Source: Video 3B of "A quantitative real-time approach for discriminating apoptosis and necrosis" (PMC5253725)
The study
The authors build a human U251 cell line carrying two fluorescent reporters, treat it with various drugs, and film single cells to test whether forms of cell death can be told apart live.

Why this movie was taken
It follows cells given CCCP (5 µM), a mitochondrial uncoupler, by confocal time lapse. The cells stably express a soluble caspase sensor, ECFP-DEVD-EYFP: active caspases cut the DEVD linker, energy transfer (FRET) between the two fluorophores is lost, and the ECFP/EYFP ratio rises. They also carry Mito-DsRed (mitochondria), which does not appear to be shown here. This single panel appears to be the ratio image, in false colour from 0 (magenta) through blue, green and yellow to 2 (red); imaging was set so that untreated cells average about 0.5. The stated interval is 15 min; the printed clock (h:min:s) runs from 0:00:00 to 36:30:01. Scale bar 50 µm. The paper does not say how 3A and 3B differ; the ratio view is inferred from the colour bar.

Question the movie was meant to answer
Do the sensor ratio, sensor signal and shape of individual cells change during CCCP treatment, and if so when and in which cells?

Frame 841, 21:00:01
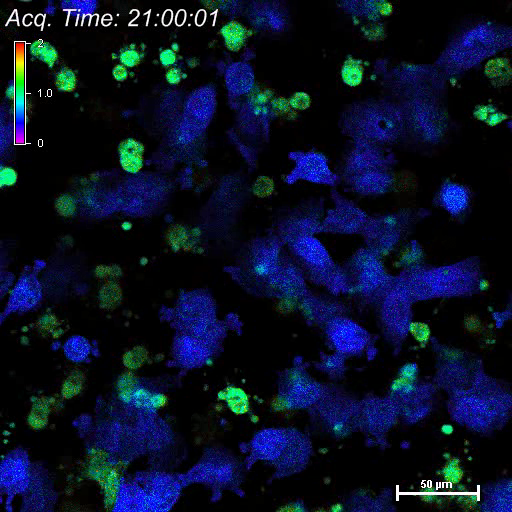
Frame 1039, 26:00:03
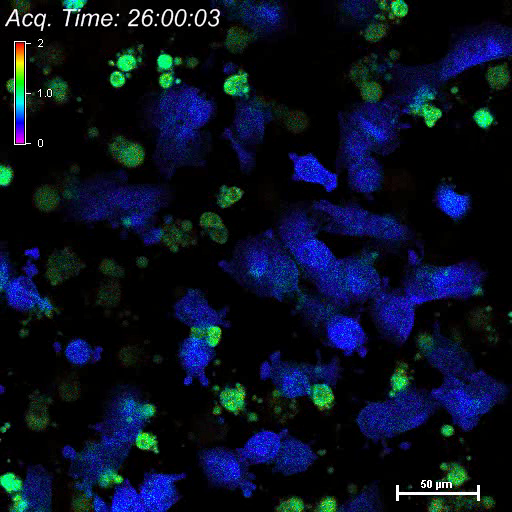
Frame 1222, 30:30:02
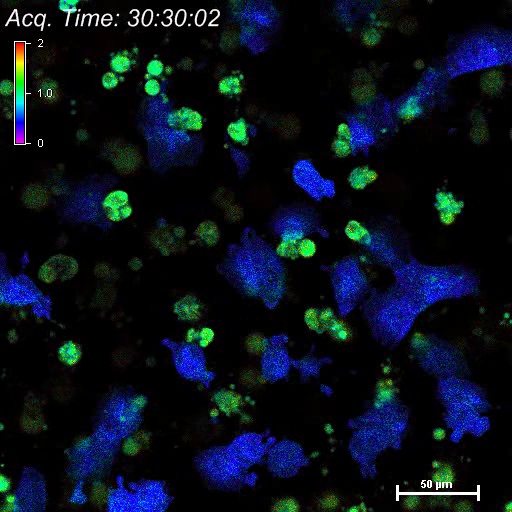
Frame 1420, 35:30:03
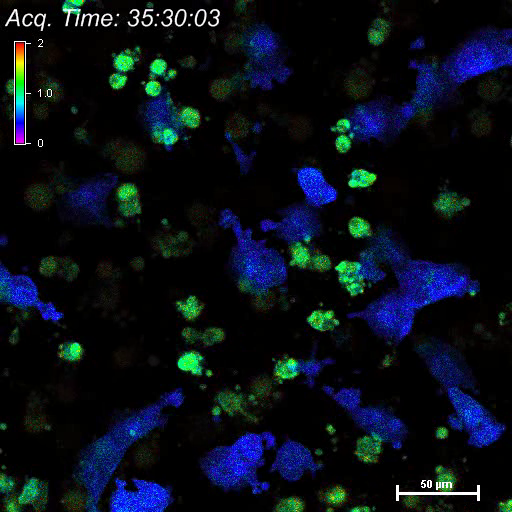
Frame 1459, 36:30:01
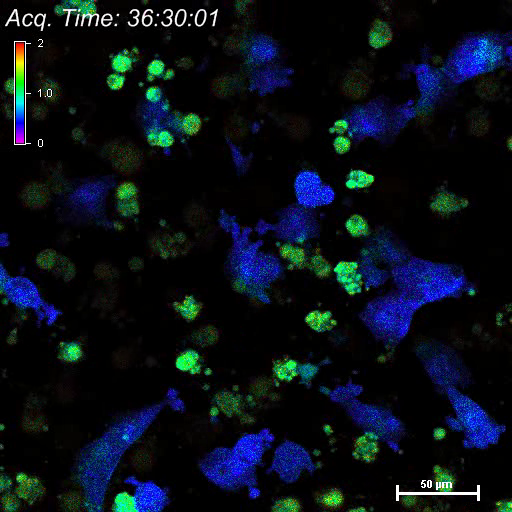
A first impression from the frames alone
Adjacent apoptotic bodies of similar age lose or keep sensor independently. In the frames, a contracting cell at about 29 h becomes a group of touching high-ratio bodies by 30.5-31 h. By 32 h one body is a wider, faint ghost, while its neighbour stays bright and lobed to 36.5 h. Drug, medium and local environment are shared, so bulk conditions do not explain a membrane lifetime of about two hours against more than five. Inference: if both come from one cell, failure is decided locally, for example by how NINJ1, gasdermin E, pannexin or ion load is partitioned, or by whether a body contains nucleus. If they come from two cells, this is cell-to-cell variation with age and place nearly matched.

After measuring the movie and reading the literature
Two neighbouring dead cells leak at different times
In one pair of touching cells that died about half an hour to an hour apart, one lost its fluorescent sensor after about two hours while the other kept it for at least six and a half, and the mitochondria channel indicates they were two separate cells, not two pieces of one.

The tests that would settle this finding cannot be run: there is no z-stack, no impermeant dye and no nuclear marker. What follows rests on 1 pair in 1 CCCP field.

A dead cell that is not eaten eventually leaks. In this assay a leaking corpse loses its soluble sensor but keeps Mito-DsRed, which the authors use to call necrosis. The first reader saw two touching high-ratio bodies, one fading and one not, and proposed that pieces of one corpse might fail independently.

The different fates are real. The right body falls from 145 to 51 between 31.0 and 31.5 h and to 13 by the end; the left goes from 123 to 153, and a living neighbour stays bright. That excludes bleaching and scaling. Defocus is unlikely: the neighbour stays equally sharp, and the faded body is wider with mitochondrial puncta in the plane.

The origin was misread. Video 3A shows two cells before death. A compact one turns high-ratio at 29.0 h. A dim, spread one behind it, with its own mitochondria, is low at 29.0 h and condensed by 30.0 h. The second becomes the lasting left body. The first most probably becomes the one that leaks, after about 2-2.5 h; the other had not leaked after 6.5 h. Against this, the first body is nearly out of plane at 30.0 h and returns at 30.5 h, so its identity there is inferred.

This is the reader's own fallback, cell-to-cell variation. Cause is untested: nothing here bears on NINJ1, gasdermin E, pannexin or nucleus. By a rough tracker, 53 of 71 bodies born by 30 h stay detected at least 6.5 h and 6 of 71 end within 3 h, so the lasting body is the usual one.

Independence as a rule is not shown. In valinomycin all 4 cells lost sensor within about 1 h. Near pairs here were, if anything, more alike than far pairs, 2.75 against 4.0 h, on only 8 pairs. A possible sister pair faded roughly two hours apart after some 13 h.

The source paper reports this kind of event, with an interval of 45 min to 3 h, and no necrosis in doxorubicin within 8-10 h. Figure 3a shows this field without the fade; Figures 4 and 5 and Supplementary S2 give CCCP end points only. NINJ1 work already addresses apoptotic-body lysis. Little is new beyond one clear example.

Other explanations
(1) Sister bodies of one cell failing independently, about 8%. For: they touch, and A is nearly absent at 30.0 h, so the right body at 30.5 h could be a bleb of B. Against: two cells before death, and the body reappears about 10 px from A's last place with DsRed. Deciding test, 15-min z-stacks, is not available. (2) A left the focal plane, about 11%. For: it did so at 30.0 h. Against: after 31 h it is wider, stays faint for 5 h, keeps puncta in plane, with B sharp. (3) Bleaching or display scaling, under 1%: B and live cell hold or rise. (4) A much older corpse, under 1%: A was low-ratio at 28.5 h. (5) NINJ1, gasdermin E, pannexin, ion load or nucleus partitioning: untested; no marker or perturbation.

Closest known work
Nearest: PMC5253725 (source, opened), same reporter, same field, same kind of event with a 45 min-3 h interval. Left as new: only the description of this pair, and a rough count suggesting many CCCP corpses here keep sensor beyond 3 h, which the paper states only for doxorubicin. PMC12401683 (opened, passages): NINJ1 on apoptotic bodies controls their lysis; bodies last about 3-6 h in culture; bulk LDH and dextran assays in the passages read, no paired corpses. PMC8720079 (opened, passages): GSDME and dextran efflux in secondary necrosis; heterogeneous dextran loss among dying cells. PMC6288192 (opened, passages): GSDME does not set secondary necrosis in Jurkat/THP-1. PMC12697764 (opened, passages): secondary necrosis independent of GSDME. PMC7556867 (opened; my search words gave no match): single-cell ATP loss after caspase-3. PMC5216131, PMC10657445: abstracts only.

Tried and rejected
Neighbour concordance: median lifetime difference 2.75 h in 8 near pairs, 4.0 h in 260 far pairs; if anything near pairs are more alike, which goes against independence, but too few and noisy to claim. Tracker lifetimes: rough only; filmstrips show many short tracks end by motion or threshold. Peak and half-max area of A in a check contaminated by B's small lobe after 31.5 h, not used. Possible sister bodies near (294,121): a mitochondria-rich body loses sensor at about 19.5-21.5 h and a mitochondria-poor one at about 21.5-23.5 h, fairly close together after some 13 h, which also speaks against strong independence; a second rounded cell lay there beforehand, so origin is unclear.

